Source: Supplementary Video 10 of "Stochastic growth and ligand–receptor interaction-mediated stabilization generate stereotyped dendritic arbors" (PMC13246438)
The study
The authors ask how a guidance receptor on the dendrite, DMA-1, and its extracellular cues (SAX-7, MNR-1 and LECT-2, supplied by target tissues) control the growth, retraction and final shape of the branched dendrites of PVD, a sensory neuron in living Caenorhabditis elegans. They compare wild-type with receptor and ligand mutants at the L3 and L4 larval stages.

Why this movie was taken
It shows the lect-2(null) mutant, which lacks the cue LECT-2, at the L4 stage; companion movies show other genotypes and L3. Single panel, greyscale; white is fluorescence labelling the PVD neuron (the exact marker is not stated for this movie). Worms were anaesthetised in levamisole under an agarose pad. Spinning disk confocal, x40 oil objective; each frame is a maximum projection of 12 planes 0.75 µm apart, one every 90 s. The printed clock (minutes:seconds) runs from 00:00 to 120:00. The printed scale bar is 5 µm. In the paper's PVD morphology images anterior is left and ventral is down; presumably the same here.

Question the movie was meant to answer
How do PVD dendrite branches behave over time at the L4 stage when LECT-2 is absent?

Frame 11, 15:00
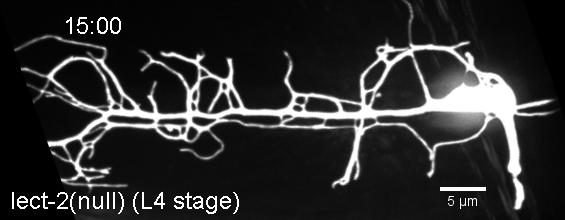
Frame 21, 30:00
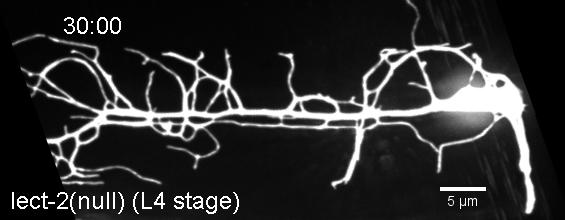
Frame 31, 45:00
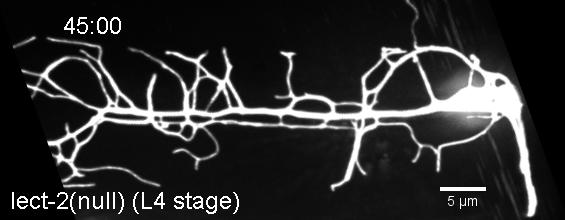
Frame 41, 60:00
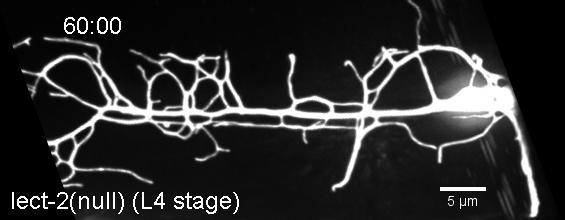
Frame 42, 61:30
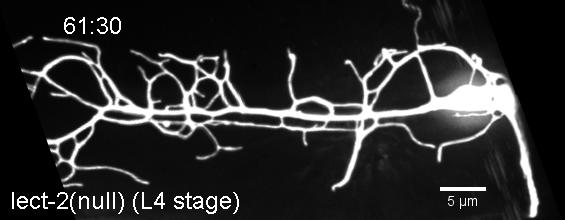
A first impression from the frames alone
A dendrite tip meets its sister, then seems to turn and grow along the sister's spur and past its end. The notes call this a spur that regrew. The close-ups suggest another reading. At 13:30-16:30 a short second strand already lies against the spur. At 60:00-61:30 the anterior neurite ends just short of the junction. By 63:00-64:30 it touches again, and by 67:30-72:00 the spur is thick and double. At 75:00-81:00 the anterior-side strand runs on ventrally while the posterior-side strand ends in a step partway along. So the roughly 3 µm of growth probably belongs to the anterior neurite, which used its sister as a track. Sister PVD dendrites normally withdraw on contact, so following and overtaking a sister would be the opposite response. Without LECT-2, dendrite-dendrite adhesion may replace the missing epidermal substrate. That explanation is inference.

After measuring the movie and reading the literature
Dendrite tip runs along and past its sister
At one spot in one worm lacking the guidance cue LECT-2, a nerve-branch tip met a sister branch, grew down beside it and once ran about 2.7 micrometres past its end; whether the sister guided it is untested.

Sister PVD dendrites normally retract on contact, and netrin-pathway mutants often fail to. The first reader proposed that in this lect-2(null) L4 animal a tip did the opposite, using its sister as a track.

What cannot be tested comes first. There are no z-stacks, no single-neurite label, no blind count of contacts and no wild-type L4 control, because the file opened for it prints L3. Contact, adhesion and a role for LECT-2 loss therefore stay open.

The event itself is real. At 60:00-61:30 the anterior tip stops short of the posterior neurite's spur. It touches again, and the spur doubles from the junction downward, 5.0 to 7.7 pixels wide, while its end stays put. Then a thin strand runs about 2.7 µm past that end in 3 minutes, leaving a step that lasts to frame 58. Brightness roughly adds, with scatter: 942-1000 before, 1383 doubled, 417-501 for the strand alone. The left strand is continuous with the anterior neurite, so I put its ownership at about 88%. Dimming of the anterior neurite is not good evidence, since the posterior one dims too.

The count at this site is 3 extensions along the partner, of which 1 overtook and 1 is a single frame just before the view changes. Against these stand 2 withdrawals along the sister, 1 loss of touch, and about 27 minutes of contact without following. The 13:30 doublet is the end of one of those withdrawals. This is a shared path with both outcomes, not a switched response.

Elsewhere, 1 of 5 movies opened gives a similar pair: in the lect-2 L3 movie two strands lie side by side with a visible gap and seem to exchange the lead, judged by eye only. In sax-7, strands merge and separate; in LRR-deleted dma-1, a tip touches and withdraws; parallel strands occur in dma-1(null).

Why the tip took that route is inference. Sister guidance is about 40%. Some 70% of the new strand lies beyond the sister, which weakens the idea. A hidden track explains part, as the spur was once longer, but the new tip went further than it ever had.

The figures plotting this experiment (Fig. 2, Extended Data Fig. 1) score gain, loss, growth and retraction, not contact. I found nothing on it in the text or supplement passages searched. The nearest paper opened is PMC6605669. What is left as new is one filmed overtaking in a ligand mutant: a new case of a known kind.

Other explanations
(1) One spur that thickened and regrew: about 0.05. Against: gap closes first, step stays at the old end through frame 58.
(2) New filopodium from the posterior spur near the junction: about 0.07. Against: doubling spreads from the anterior contact and the left strand is continuous with the anterior neurite. The dimming of the anterior neurite does not settle it: frame 49 to 50 it fell 800 to 695 (13%), but the posterior neurite also fell, 885 to 844 (5%), and the signal wanders by this much elsewhere.
(3) Strands at different depths that do not touch: about 0.25; not testable in a maximum projection. Would refute contact, not who grew.
(4) Drift, focus or display artefact: under 0.03 for frames 45-58 (steady view, frame difference 4-6 grey levels). Frames 60-81 are too defocused to use.
(5) A changed fixed response ('follow instead of withdraw'): not supported; 3 extensions against 2 withdrawals and 1 loss of touch at the same site.
(6) Specific to LECT-2 loss: untested; parallel strands also occur in sax-7, dma-1(LRR-deleted) and dma-1(null).
Probabilities of (1), (2) and (4) concern who grew; (3) concerns contact only.

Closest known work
Nearest: PMC6605669 (opened, passages read): wild-type sister tertiary PVD dendrites retract on contact; in unc-6, unc-40 and unc-5 mutants more stay in contact. Same: sister contact without withdrawal. Left as new: a filmed turn along the sister and passing of its end, once, in a ligand mutant.
PMC4169376 (opened, passages read): kpc-1 hypomorphs, sisters touch and overlap in the same focal plane; static images in passages read.
PMC10546877 (opened, passages read): self-avoidance defects from kpc-1 loss or mnr-1 excess; partial mnr-1 loss suppresses the kpc-1 defect, which speaks against 'less ligand gives more sister adhesion'.
PMC12680191 (opened): non-binding dma-1, more dynamic tips; nothing on sister following in passages read.
PMC5079751 (opened): LECT-2 guides terminal branches; no sister following in passages read; cites fly integrin work linking substrate attachment to self-avoidance.
PMC13246438 (source): turning along a ligand-bearing axon.
Abstract only, not opened: PMC12578326, PMC7793258.

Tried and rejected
Single-spur regrowth: rejected. Drift as cause: rejected for frames 45-58. Reading the 13:30-16:30 doublet as an approach: rejected, it is the end of a withdrawal. Anterior dimming as proof of ownership: dropped, the posterior neurite dims too. Raw left-edge shift in frames 8-12: corrected for drift. 'Same corridor as before' along the whole new strand: withdrawn, the new tip goes further. Frames 60-81: defocused. L3 peak tracking: two peaks, 3-6 px apart, resolved only in the upper rows of some frames, and the L3 scale-bar measurement failed, so no distance in µm and no measured overtaking is claimed there. Wild-type L4 negative: not available.

